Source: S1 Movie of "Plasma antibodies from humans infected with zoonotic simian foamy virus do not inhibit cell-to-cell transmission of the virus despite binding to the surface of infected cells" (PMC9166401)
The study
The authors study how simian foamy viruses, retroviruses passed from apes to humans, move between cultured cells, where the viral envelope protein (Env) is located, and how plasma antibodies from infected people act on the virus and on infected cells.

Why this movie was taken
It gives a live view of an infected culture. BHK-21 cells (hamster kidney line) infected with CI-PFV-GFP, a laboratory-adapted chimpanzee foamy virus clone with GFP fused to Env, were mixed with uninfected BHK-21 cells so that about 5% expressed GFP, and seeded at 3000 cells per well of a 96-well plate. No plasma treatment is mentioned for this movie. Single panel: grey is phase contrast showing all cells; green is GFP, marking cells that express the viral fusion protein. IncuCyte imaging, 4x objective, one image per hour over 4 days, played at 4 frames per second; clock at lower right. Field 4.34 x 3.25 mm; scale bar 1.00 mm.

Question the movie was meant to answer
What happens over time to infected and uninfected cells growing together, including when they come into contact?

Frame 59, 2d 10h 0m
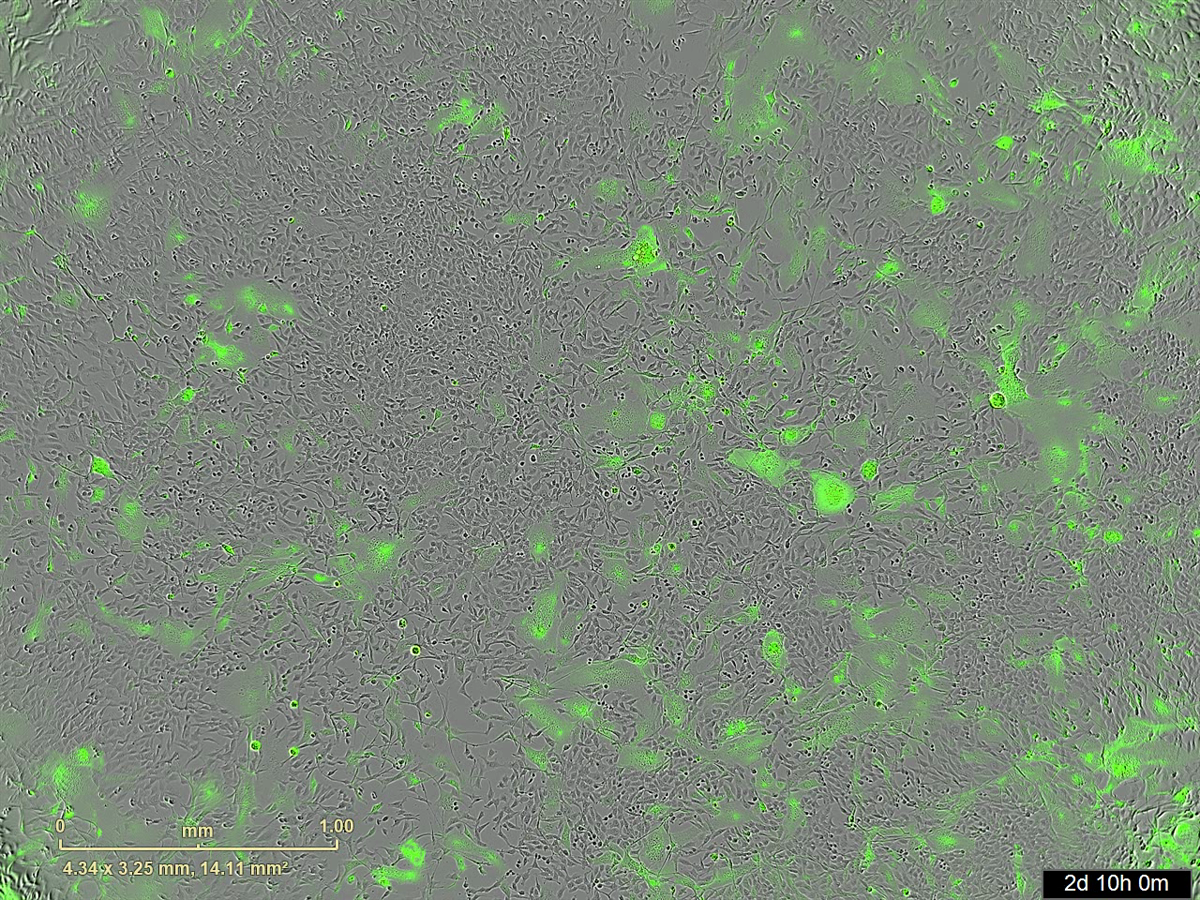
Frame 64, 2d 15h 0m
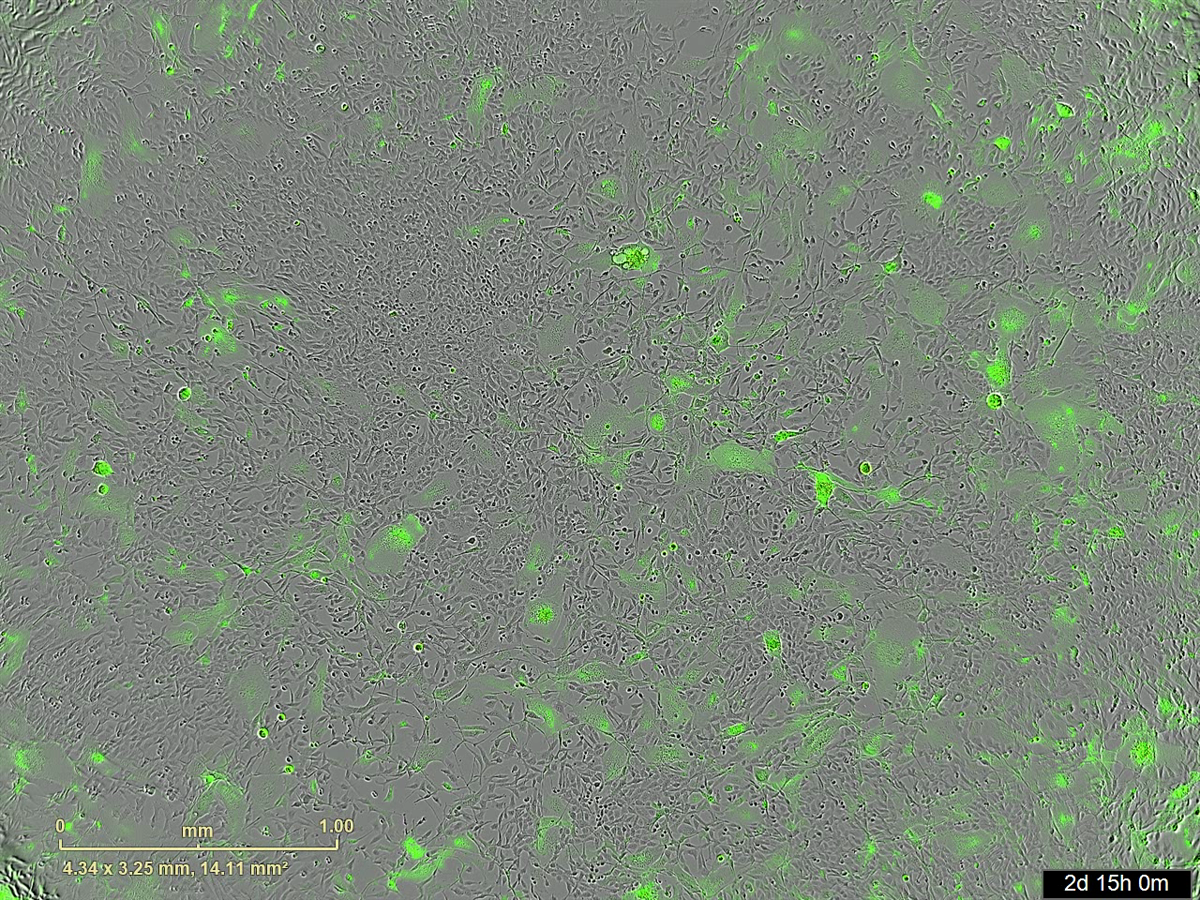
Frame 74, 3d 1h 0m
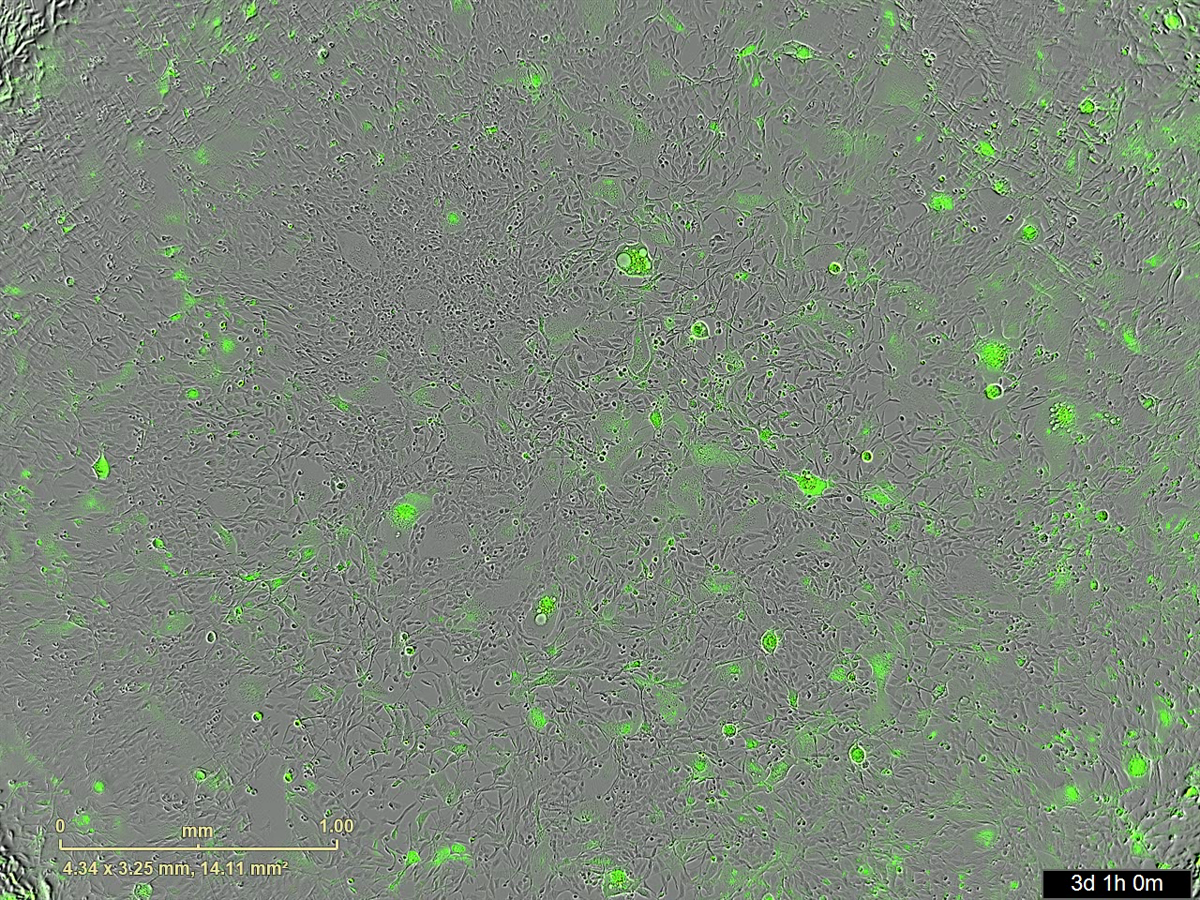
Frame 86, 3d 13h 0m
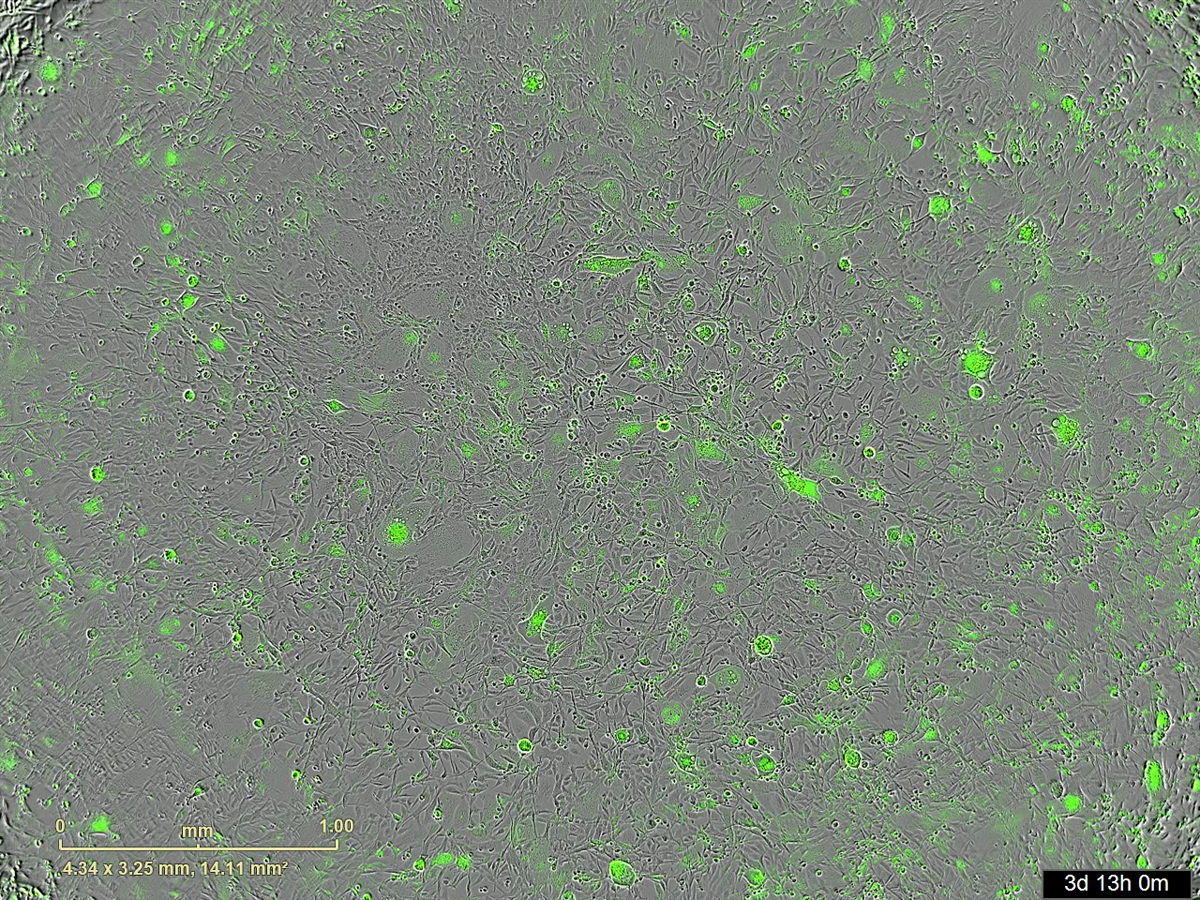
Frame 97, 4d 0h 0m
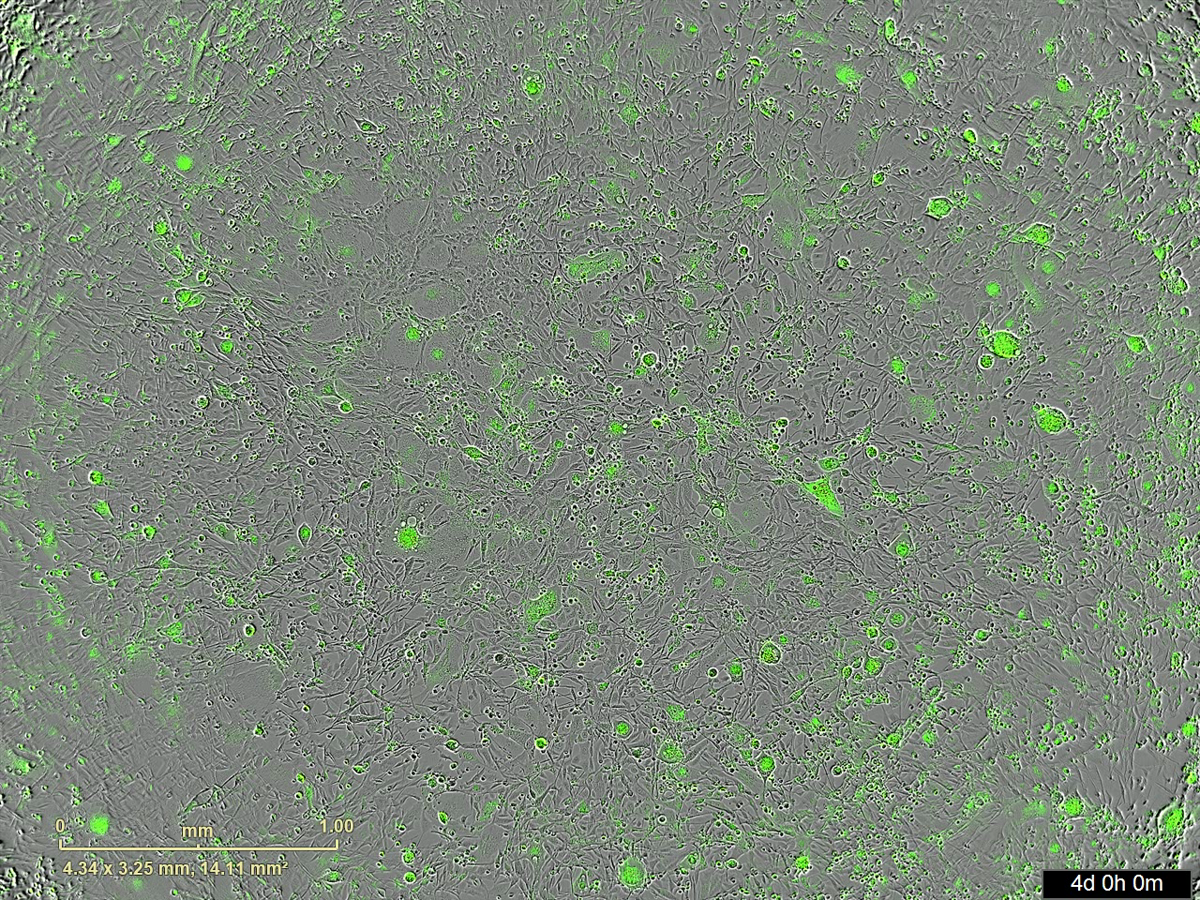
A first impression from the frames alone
Syncytia fill with giant vacuoles, then empty them and re-form smooth or spread shapes. Seen: clear spheres enlarge around an Env-bright core, some to about 40-50 µm. They then vanish over several hours: by about 3d 7h in the body above the centre, and between about 3d 9h and 3d 17h in the other two. The first two flatten or elongate; the third becomes a lobed, then smooth Env-positive oval by 3d 22h. Known: vacuolation is a classic foamy virus effect and is usually read as a step toward death. Inference: here it behaves like a reversible failure of osmotic or membrane traffic. Env-laden ER or endosomes may swell and then vent by exocytosis or recover ion balance. If so, endpoint scoring of vacuoles would overcount dying cells.

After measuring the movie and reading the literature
Virus-fused cells can lose their giant vacuoles
In one culture of hamster cells infected with a foamy virus, all three green bodies with long-lived giant vacuoles (about 40-50 micrometres) lost them while the body stayed in place; afterwards one spread, one stretched and one shrank and rounded, and whether they were healthy was not tested.

What the movie cannot test comes first: there is no death dye, fluid tracer or organelle marker, so recovery, outward emptying and compartment are inference.

Foamy viruses are named for the bubbly giant cells they make, and infection in culture is described as ending in death. The first reader noticed bubbles going away. In this well they do: an automated search for long-lived giant bright discs, checked on visible cases, found three episodes in S1, and all three ended with the vacuole lost while the green body remained. It found none in infected HT1080 cells or in either uninfected culture. The result is therefore limited to three bodies in one infected BHK-21 well, and smaller vacuoles were not counted.

Body A, above the centre, gains spheres from 2d 13h that merge to about 50 um, shrink to 34 um and are gone at 3d 6h. It then elongates and separates from a side part; its area does not increase and its total green falls, largely at the split. Body B, left of and below the centre, has a sphere of about 40 um that shrinks to 31 um and goes in the same hour; its area then rises from 6,123 to 14,927 um2. Body C, near the right edge, merges dozens of small spheres into a few; the largest vanishes between 3d 11h and 12h, the last after 3d 16h. It contracts from 31,595 to 11,055 um2 and ends rounded among green fragments. Only one of three thus clearly spreads, and C may be dying.

Losses are local and neighbours stay sharp, so focus or splicing is unlikely, though A and B coincide. Inner green rises before loss in A and B, and a green sphere replaces C's largest vacuole; rupture into the cytoplasm is as open as venting outward.

The source text returned no mention of vacuoles, and its opened live-imaging figures stop before they appear; Fig 11, S9 and S10 were not opened. The nearest opened paper films transient endo-lysosomal vacuolation in BK polyomavirus infection with little impact on death. What remains new is the merging and clearing of giant vacuoles in foamy virus-infected bodies. The warning about endpoint scoring is fair but rests on three bodies. Next: faster 20x imaging with a death dye and fluid tracer; the authors' own 20x recordings could be examined first.

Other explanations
1. Terminal collapse of dying syncytia. Against in B: area doubles. Against in A only by elongation and persistence. For in C: contraction, rounding, green fragments. 0.2 for A/B, 0.6 for C.
2. Vacuole rupture into the cytoplasm rather than emptying outward: the green sphere in C and rising inner green in A and B are compatible; not excluded, about 0.3.
3. Identity swap with a neighbour: against, bodies stay in place. Under 0.05.
4. Surface blebs: against, small spheres form within the flat syncytium and coalesce. 0.1.
5. Flattening that only hides the vacuole: possible in A, which reshapes at the time; against in B, area 6,293 to 6,123 um2 across the loss. 0.1.
6. Engulfed neighbours or nuclei: smooth bright interiors that grow and merge do not fit. 0.05; but C's green sphere at f85 could be another body.
7. Focus or display change: under 0.03, losses are local, though A and B coincide.

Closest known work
PMC11581322 (opened), nearest: BK polyomavirus causes transient vacuolation of kidney cells by time-lapse; most early vacuoles go before 36 h; LAMP1/Rab7/dextran-positive; little impact on death. Same: virus-linked vacuoles that disappear. Differs: uptake-driven vacuoles in unfused cells, with death dye and markers. Left as new: giant vacuoles merging and clearing in three foamy virus-infected bodies, without those markers.
PMC8003144 (opened): foamy viruses named for vacuolated giant cells; infection in vitro said ultimately to lead to cell death; no reversal in passages returned.
Abstracts only: PMC5342458 (vacuolization in death and survival), PMC6023832 (endocytic vacuoles that rupture or exocytose), PMC11542918 (giant vacuole and survival), PMC7212415 (nodavirus lysosomal vacuoles and death).

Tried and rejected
First crops missed the bodies through the sheet-title offset. A blob detector failed its positive control and was discarded; a script had a bug and another returned nothing; the FFT disc-ring version passed controls and was run on all movies. Diameters carry about 4-7 um error; those read after loss are meaningless. The round body at (770,650) was rejected as the 'disc' because it stays round. My earlier wording that A 'spread again' was dropped: its area did not rise.

